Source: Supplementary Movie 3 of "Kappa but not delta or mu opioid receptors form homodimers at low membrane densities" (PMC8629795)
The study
The authors use live-cell fluorescence imaging, including single-molecule imaging, to ask whether delta, kappa and mu opioid receptors exist as single molecules or as pairs in the membrane of living CHO cells, and how this depends on receptor density.

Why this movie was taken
It belongs to the conventional two-colour single-molecule experiments, in cells chosen for low receptor density (below 5 per µm²). The cell makes two versions of the same receptor: one fused to a monomeric GFP (green), the other to a SNAP-tag labelled with the orange-red dye DY-549P1 (red). Overlapping green and red signals look yellow. Total internal reflection illumination, alternating between the two excitation colours. This is a single-panel close-up of a small membrane area; which of the three receptors is shown is not stated. The printed clock runs from 30 to 1440 ms, over 48 frames (about 30 ms per frame). Scale bar 1 µm.

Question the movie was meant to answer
How do green- and red-labelled receptors move relative to each other over time, and how long does any overlap last?

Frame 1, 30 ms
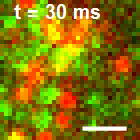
Opioid receptors are seven-helix membrane proteins that bind opioid peptides and drugs and signal inward, mainly through Gi/o proteins. They drift sideways in the fluid bilayer, so at low density two receptors should meet often by chance. The experiment asks whether such meetings are brief encounters or produce pairs that travel together. This CHO cell makes one receptor in two versions, tagged with mGFP or with a DY-549P1-labelled SNAP-tag, and TIRF restricts excitation to the membrane near the coverslip. Pairs of two mGFP or two SNAP receptors would not show up as overlap.

In this patch, roughly 3 µm across, many receptors appear apart from the other label: one SNAP receptor sits alone at the right, two more lie below the centre, and mGFP spots lie beside them. Both labels coincide in an elongated patch above the centre, in a neighbouring spot above it and at the lower left edge. The elongated patch is larger than one compact spot, so it probably holds several receptors close together. Overlap means only proximity within the diffraction limit, a few hundred nanometres, far wider than a receptor, and the mGFP signal is noisy. A single frame cannot separate pairs from neighbours; shared movement and its duration will be the test.

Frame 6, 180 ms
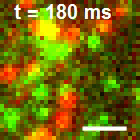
Receptors carrying the two labels are parting at some sites and staying together at others. In the elongated patch above the centre, SNAP signal shifts to one side of the mGFP, shrinks to a small spot by 90 ms and drops to a faint residue at the same place from 120 ms, while mGFP remains. This supports several receptors sharing the patch briefly, though dye bleaching could also end the overlap. The neighbouring spot nearer the top keeps both labels throughout these 150 ms, longer than a fleeting crossing, but it moves too little to distinguish a pair from receptors held in one small domain.

Mobility also differs. Two SNAP receptors below the centre barely move, perhaps confined by the cortical skeleton or a clathrin-coated structure. At the left, one SNAP receptor jumps roughly 0.35 µm in the last 30 ms, fast but plausible for free diffusion, while another comes to overlap mGFP from about 120 ms. The isolated SNAP receptor at the right dims at 90 ms and is gone by 120 ms without having moved, so it probably bleached.

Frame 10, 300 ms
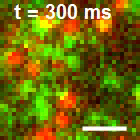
Overlaps between the two receptor versions are ending at some sites while one outlasts this interval. Near the lower edge, a SNAP receptor that stays in place is visited by mGFP, strongest at 210 ms; the mGFP weakens by 240 ms and is gone by 270 ms. That contact lasted under 100 ms, as expected for a passing receptor, although mGFP bleaching could also have ended it. The SNAP receptor at the left that had met mGFP shows only patchy overlap and is almost purely SNAP by 300 ms, so that contact lasted under 200 ms. Its SNAP neighbour, without clear mGFP, shifts about 0.25 µm in the last 30 ms, again consistent with free diffusion.

The overlap nearest the top has now lasted about 270 ms. Both labels drift slightly together, but by 300 ms mGFP extends beyond the SNAP signal on one side, so separation may be starting. The upper of the two slow SNAP receptors below the centre keeps mGFP at its edge, offset by about 0.2 µm, which suits confined neighbours as well as partners. The mGFP patch above the centre breaks into weaker spots, supporting several receptors dispersing or bleaching.

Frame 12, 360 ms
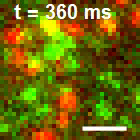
A receptor pairing that looked ready to separate has tightened again, while a new contact forms nearby. At the overlap nearest the top, mGFP and SNAP signals coincide more fully at 360 ms and have shifted together by roughly 0.15 µm. My suggestion that they were separating was premature. About 330 ms of overlap with shared drift favours a transient pair, although co-confinement remains possible.

At the left, an mGFP receptor appears beside the lower SNAP receptor at 330 ms and largely overlaps it by 360 ms, leaving some SNAP signal offset. This is a fresh contact or a re-encounter, too young to call a pair. Another SNAP receptor appears higher on that side, probably by diffusing in.

The mGFP patch above the centre brightens and becomes more compact, against lasting dispersal or bleaching; receptors may have regrouped, or mGFP fluctuated. The slow SNAP receptors below the centre stay nearly in place, consistent with confinement.

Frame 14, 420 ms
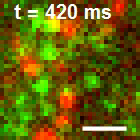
The longest-lived contact between the two receptor versions persists while a newer one has already ended. Near the top, mGFP and SNAP signals still coincide after about 390 ms and shift together by roughly 0.1 µm. A separate mGFP spot now lies on one side, probably another receptor, so three or more may be sharing this area; a transient pair and a shared confinement zone both remain possible.

At the left, the lower SNAP receptor loses its strong mGFP overlap by 390 ms and stays nearly in place. That contact lasted under 90 ms, as expected for a chance encounter, though mGFP blinking or bleaching could also end it.

An mGFP receptor below it moves about 0.3 µm in 60 ms, consistent with free diffusion. The mGFP patch above the centre splits and leaves one compact spot, so the regrouping I suggested did not last. The upper slow SNAP receptor below the centre keeps its offset mGFP neighbour.

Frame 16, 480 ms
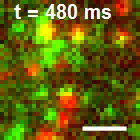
The long-lived mGFP/SNAP contact near the top now behaves more like a joint traveller than two receptors held in one fixed spot. Both labels move about 0.2 µm together in 60 ms, first sideways and then toward the centre, and still coincide after about 450 ms. This strengthens the case for a transient pair, although mGFP also extends beyond the SNAP signal, so a third receptor probably remains close.

Two other SNAP receptors gain mGFP signal while moving. The nearer one shifts about 0.2 µm, touches mGFP at its edge by 450 ms and overlaps it strongly by 480 ms; the one farther right moves almost 0.4 µm and acquires a small, offset overlap. Both contacts are too young to separate binding from chance crossing.

Below the centre, the slow SNAP receptors remain confined; the upper one briefly overlaps its mGFP neighbour more fully at 450 ms, then is offset again, consistent with jostling or localisation noise rather than a stable pair.

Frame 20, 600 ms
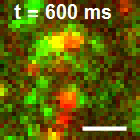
The longest-lived mGFP/SNAP contact keeps travelling as a unit, while a younger one beside it comes apart. Near the top, both labels move about 0.3 µm toward the centre and still coincide after about 570 ms. Two receptors held in one fixed spot would not do this, so a transient pair is now the better reading. However, other mGFP receptors blend with it, most clearly at 510 ms, so the SNAP receptor could have exchanged partners.

The neighbouring contact, strongest around 480–510 ms, starts to separate at 540 ms. By 570 ms its SNAP receptor lies roughly 0.25 µm from the mGFP signal, so this overlap lasted under 120 ms. Because both signals are still visible then, they separated rather than bleached. That SNAP receptor now sits beside the persistent pair without merging with it.

At the lower edge, a SNAP receptor that had stayed put gains mGFP at 570 ms, and both labels lie about 0.25 µm away at 600 ms, so a second contact has made one joint step. The left SNAP receptor overlaps mGFP only briefly, around 510–540 ms. The SNAP receptor farther right fades by 570 ms and is not seen at 600 ms, through bleaching, blinking or departure.

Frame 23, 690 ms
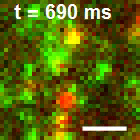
The receptors in the long-lived cluster near the top are re-sorting. The two SNAP signals, still resolvable about 0.35 µm apart at 630 ms, blur together beside a broad mGFP signal at 660 ms. By 690 ms one compact mGFP/SNAP spot remains near the second SNAP receptor's earlier site, while most mGFP lies about 0.5 µm away toward the centre. Total SNAP signal here falls by nearly half over these 60 ms, so one of the two SNAP receptors was lost.

Overlap in this area now spans about 660 ms, but it may not be a single pair. The simpler reading is that the original pair's SNAP dye bleached and the second SNAP receptor, already at this site, took up an mGFP partner. Otherwise the original pair moved there, roughly 0.35 µm, as the second SNAP receptor bleached or left. This weakens my reading of one continuous pair.

The upper slow SNAP receptor below the centre stays put, still confined. mGFP reaches its lower neighbour, clearest at 690 ms, too recent to call pairing. The contact at the lower edge still shows both labels and has drifted closer to that site. At the right, the SNAP signal missing at 600 ms is faintly back by 630 ms and overlaps mGFP at the edge of view by 690 ms, so it had probably blinked or dimmed. The left SNAP receptor is lost after 600 ms, bleached or gone.

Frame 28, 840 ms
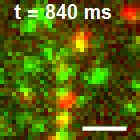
The compact mGFP/SNAP contact near the top persists and travels as a unit again. Both labels coincide throughout these 150 ms, lingering until about 780 ms, then shifting roughly 0.2 µm together away from the other mGFP receptors by 840 ms. That joint step, with the crowd left behind, fits a physical pair better than chance crowding. At 840 ms the SNAP signal extends beyond mGFP on one side, but similar offsets have reversed before. Because of the re-sorting around 660–690 ms, I count only this 150 ms securely for this pair.

The neighbouring mGFP receptors do not follow. Their broad patch brightens at 720 ms, stretches toward the centre by 810 ms and breaks into weaker spots by 840 ms, so several receptors probably diffused apart, with some bleaching possible.

The upper slow SNAP receptor stays confined while mGFP comes to overlap its edge from 810 ms. The lower one keeps mGFP at or beside it throughout, shifting between offset and compact overlap, perhaps within shared confinement. Just below, the lower-edge contact still shows both labels, about 270 ms after mGFP joined it, but more mGFP crowds in and its SNAP signal weakens by 840 ms, so whether this is one pair cannot be told. A SNAP receptor enters at the upper right corner without clear mGFP.

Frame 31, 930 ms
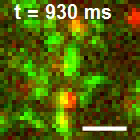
The compact mGFP/SNAP contact near the top keeps moving as a unit, which strengthens the case for a transient pair. Both labels shift about 0.4 µm away from the centre by 900 ms, then about 0.15 µm sideways by 930 ms. The offset at 840 ms closes by 870 ms, so it was probably jitter. Secure overlap is now about 240 ms, although by 930 ms the mGFP contribution is weaker and lies toward one side, so dissociation, blinking or bleaching may be starting.

The upper slow SNAP receptor below the centre behaves differently: mGFP overlap almost vanishes at 870 ms, returns at its edge by 900 ms and covers half of it by 930 ms, while the SNAP receptor stays put. Repeated encounters within a confined area would explain this. The lower slow SNAP receptor keeps mGFP, and both stay in place. At the lower edge the SNAP signal is gone by 870 ms while mGFP remains, so that contact ended as the SNAP receptor bleached or left. The mGFP receptors nearer the centre gather again into an elongated patch, so my account of their dispersal was premature. The SNAP receptor in the upper right corner drifts slowly, still without clear mGFP.

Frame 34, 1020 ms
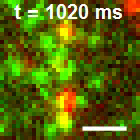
The mGFP/SNAP pair near the top is still travelling together, and the dissociation I suspected at 930 ms did not happen. Its mGFP signal is strong again by 960 ms, so the weak moment was probably blinking or noise. Both labels then move about 0.25 µm sideways in small steps, bringing secure overlap to about 330 ms. Repeated joint displacement fits a transient pair better than chance crossing, though a shared moving domain cannot be excluded.

The lower slow SNAP receptor keeps mGFP overlap throughout these 90 ms, becoming more compact by 1020 ms. It barely moves, so binding and co-confinement look alike here. Its upper neighbour overlaps mGFP less at 960–990 ms, then more again at 1020 ms, supporting repeated contact within a confined area or fluctuating mGFP.

The central mGFP patch resolves into at least two spots and stretches toward the travelling pair, consistent with several independently moving receptors. The corner SNAP receptor drifts toward the edge of view without clear mGFP, apparently unpaired with that label.

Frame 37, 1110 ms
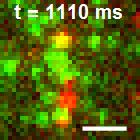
The mGFP/SNAP pair near the top keeps travelling together, bringing its secure overlap to about 420 ms. It pauses until 1050 ms, then both labels move roughly 0.2 µm toward the central mGFP receptors by 1110 ms, reversing its earlier drift away, as a diffusing pair would. Its mGFP signal weakens at 1080 ms but is strong again at 1110 ms, so this looks like blinking or noise rather than partner loss. The pair now borders the crowd, where a partner exchange would be hard to detect.

Below the centre, the upper slow SNAP receptor loses most of its side mGFP overlap by 1080 ms. Its signal stretches about 0.3 µm toward the central mGFP patch, touching it briefly; a second SNAP receptor or movement during exposure could explain this. The lower one stays compactly overlapped until 1080 ms, then its labels shift apart by about 0.2 µm, which favours confined neighbours over a tight pair.

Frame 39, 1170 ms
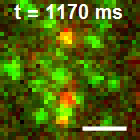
The mGFP/SNAP pair near the top stays together while the mGFP crowd beside it thins out, so its overlap does not depend on those neighbours. The broad central patch weakens by 1140 ms and leaves mainly one compact spot, almost 0.9 µm from the pair, by 1170 ms. Its receptors either diffused apart or bleached. The SNAP signal is offset to one side at 1140 ms, but both labels overlap again after shifting roughly 0.1 µm, bringing secure overlap to about 480 ms. The possible partner exchange at the crowd's edge now looks less likely, though it is not ruled out.

Below the centre, the stretched SNAP signal resolves at 1140 ms into two spots about 0.4 µm apart, favouring a second SNAP receptor over motion blur; it fades by 1170 ms. The lower slow SNAP receptor remains offset from its mGFP neighbour, which now lies between the two SNAP receptors, as expected for receptors sharing a confined area.

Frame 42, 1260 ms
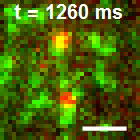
The mGFP/SNAP pair near the top keeps diffusing as a unit, bringing its secure overlap to about 570 ms. Both labels shift roughly 0.15–0.2 µm over these 90 ms and overlap strongly by 1260 ms, although some SNAP signal lies to one side at 1230 ms. Another mGFP signal approaches from the centre, borders the pair by 1230 ms and still touches it at 1260 ms. This is probably a third receptor passing close by; a partner exchange would again be hard to exclude.

Below the centre, the lower slow SNAP receptor disappears in one 30 ms step at 1200 ms, after sharing its site with mGFP for almost 500 ms without moving. The upper SNAP spot neither brightens nor shifts, so the dye probably bleached or went dark rather than joining it, though a quick exit is possible. This was a long overlap without joint travel, which co-confinement explains as well as binding, in contrast to the moving pair. The upper receptor stays in place; mGFP, probably the lower site's own, covers its lower half at 1200 ms, then lies back near the lower site by 1230 ms, so an mGFP receptor can move about 0.25 µm within this confined area.

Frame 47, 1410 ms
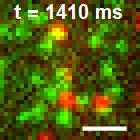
The mGFP/SNAP pair near the top keeps diffusing as a unit, and secure overlap now reaches about 720 ms. Both labels step roughly 0.2 µm away from the centre by 1290 ms, linger, then move almost 0.2 µm sideways by 1410 ms. The bordering mGFP signal is gone by 1290 ms while the pair stays together, supporting a passing third receptor. The mGFP dims at 1320 ms but recovers, again suggesting blinking or noise. Another mGFP receptor borders the pair at 1410 ms.

The slow SNAP receptor stays put, but its overlap with the mGFP below it has ended by 1290 ms. Both signals persist, mostly 0.4–0.5 µm apart, so this was separation rather than bleaching.

To its right, a SNAP receptor appears faintly at 1350 ms and brightens at 1380 ms as a short streak pointing back toward the faint signal, with mGFP only at its edge. By 1410 ms it is compact, about 0.3 µm from where it first appeared. It therefore seems to be moving as it brightens; its dye may have left a dark state, or the receptor may have been delivered to this membrane. Some earlier losses I called bleaching could likewise have been blinking.

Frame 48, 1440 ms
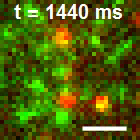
The mGFP/SNAP pair near the top is still together as the movie ends, so its secure overlap of about 750 ms is a minimum lifetime. Both labels shift roughly 0.15 µm in this last step. Its mGFP is weaker and strongest toward one side, but similar dips recovered before, so this is not evidence of dissociation. The mGFP receptor that bordered the pair is now fainter and separated from it, consistent with another passing neighbour.

The recently appeared SNAP receptor at the lower right gains mGFP over its lower half while staying nearly in place. One frame cannot separate binding from a chance encounter. The slow SNAP receptor remains about 0.4 µm from the mGFP below it, so their parting has held.

Overall, many contacts in this patch last under 200 ms. Two kinds last longer: one probable pair that keeps travelling, and an overlap at a fixed site that held for almost 500 ms, more like shared confinement. A shared moving domain or an unseen partner exchange remains possible for the pair, and one patch cannot give a typical pair lifetime.

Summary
Opioid receptors are Gi/o-coupled membrane proteins that diffuse sideways in the bilayer, so at low density they meet by chance. The two tags reveal only meetings between an mGFP and a SNAP receptor. Early on, several receptors shared a patch above the centre, and one SNAP receptor there parted from mGFP or bleached by 180 ms. Many mobile contacts were brief: at the left, mGFP/SNAP overlaps ended by 300 and 390 ms, and one near the top came apart by 570 ms. Also near the top, a contact present from the start travelled jointly until receptors re-sorted around 660–690 ms, when one of two SNAP receptors was lost. From 690 to 1440 ms, one compact mGFP/SNAP contact moved as a unit in several directions while other mGFP receptors came and went, probably as a pair. At the lower edge, mGFP joined a stationary SNAP receptor at 570 ms; the two stepped together, then overlapped in most frames until 840 ms in growing mGFP crowding. Below the centre, one SNAP signal stayed put all movie, and at the site beneath it both labels coexisted from 690 to 1170 ms without travelling, consistent with confinement. SNAP signal declines over the movie, so some losses are probably bleaching or blinking.

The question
The movie answers partly. Many receptors move independently and overlap the other label briefly, often for under 200 ms. One probable pair co-moves near the top for at least 750 ms (690–1440 ms). Frames at 840, 1110 and 1440 ms show it at different positions; across the frames between, displacements of the two labels are strongly correlated, the best evidence for a pair. When SNAP spots are compared with mGFP from other moments, chance overlaps in this patch reach only about 360 ms. Earlier overlap from 30 to about 660 ms may belong to the same pair, but the re-sorting makes a different SNAP receptor at least as likely. The pair outlasts the recording, so its lifetime is a minimum. For mu receptors labelled with fluorescent ligands, most were single and pairs lasted about 1.8 s (PMC7125027), so this duration is plausible. Overlap is diffraction-limited, same-label pairs are invisible, and a few contacts cannot give a typical lifetime or show density dependence.

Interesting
First, one SNAP signal below the centre stays in place for 1.4 s while other receptors move. I am confident it is immobile, not why. About a fifth of mu receptors were virtually immobile in one study (PMC7125027), and another found that immobility did not simply mark clathrin association (PMC6514008). A trapped receptor could explain it, as could dye stuck to the coverslip. Dye-treated cells without SNAP receptor, a clathrin marker and actin disruption would help separate these.

Second, the site just below it held mainly SNAP at 30 ms, both labels at 840 and 1110 ms, and mGFP alone at 1440 ms. SNAP vanished there in one step at 1200 ms, probably by bleaching. This may be a trap visited by successive receptors, making co-confinement resemble pairing. I am moderately sure; longer tracks and maps of repeated visits would test it. In the ligand study most mu receptors paused while overlapping (PMC7125027); the pair near the top instead kept moving.

Third, the probable pair diffuses at roughly 0.1 µm²/s, and its largest 30 ms step is about 0.23 µm, smaller than a 0.35 µm jump by an apparently single SNAP receptor early on. Pairing might slow receptors, but confidence is low: few tracks, and alternating excitation may add offset. Diffusion coefficients before, during and after pairing, against a monomeric control protein, would test it.

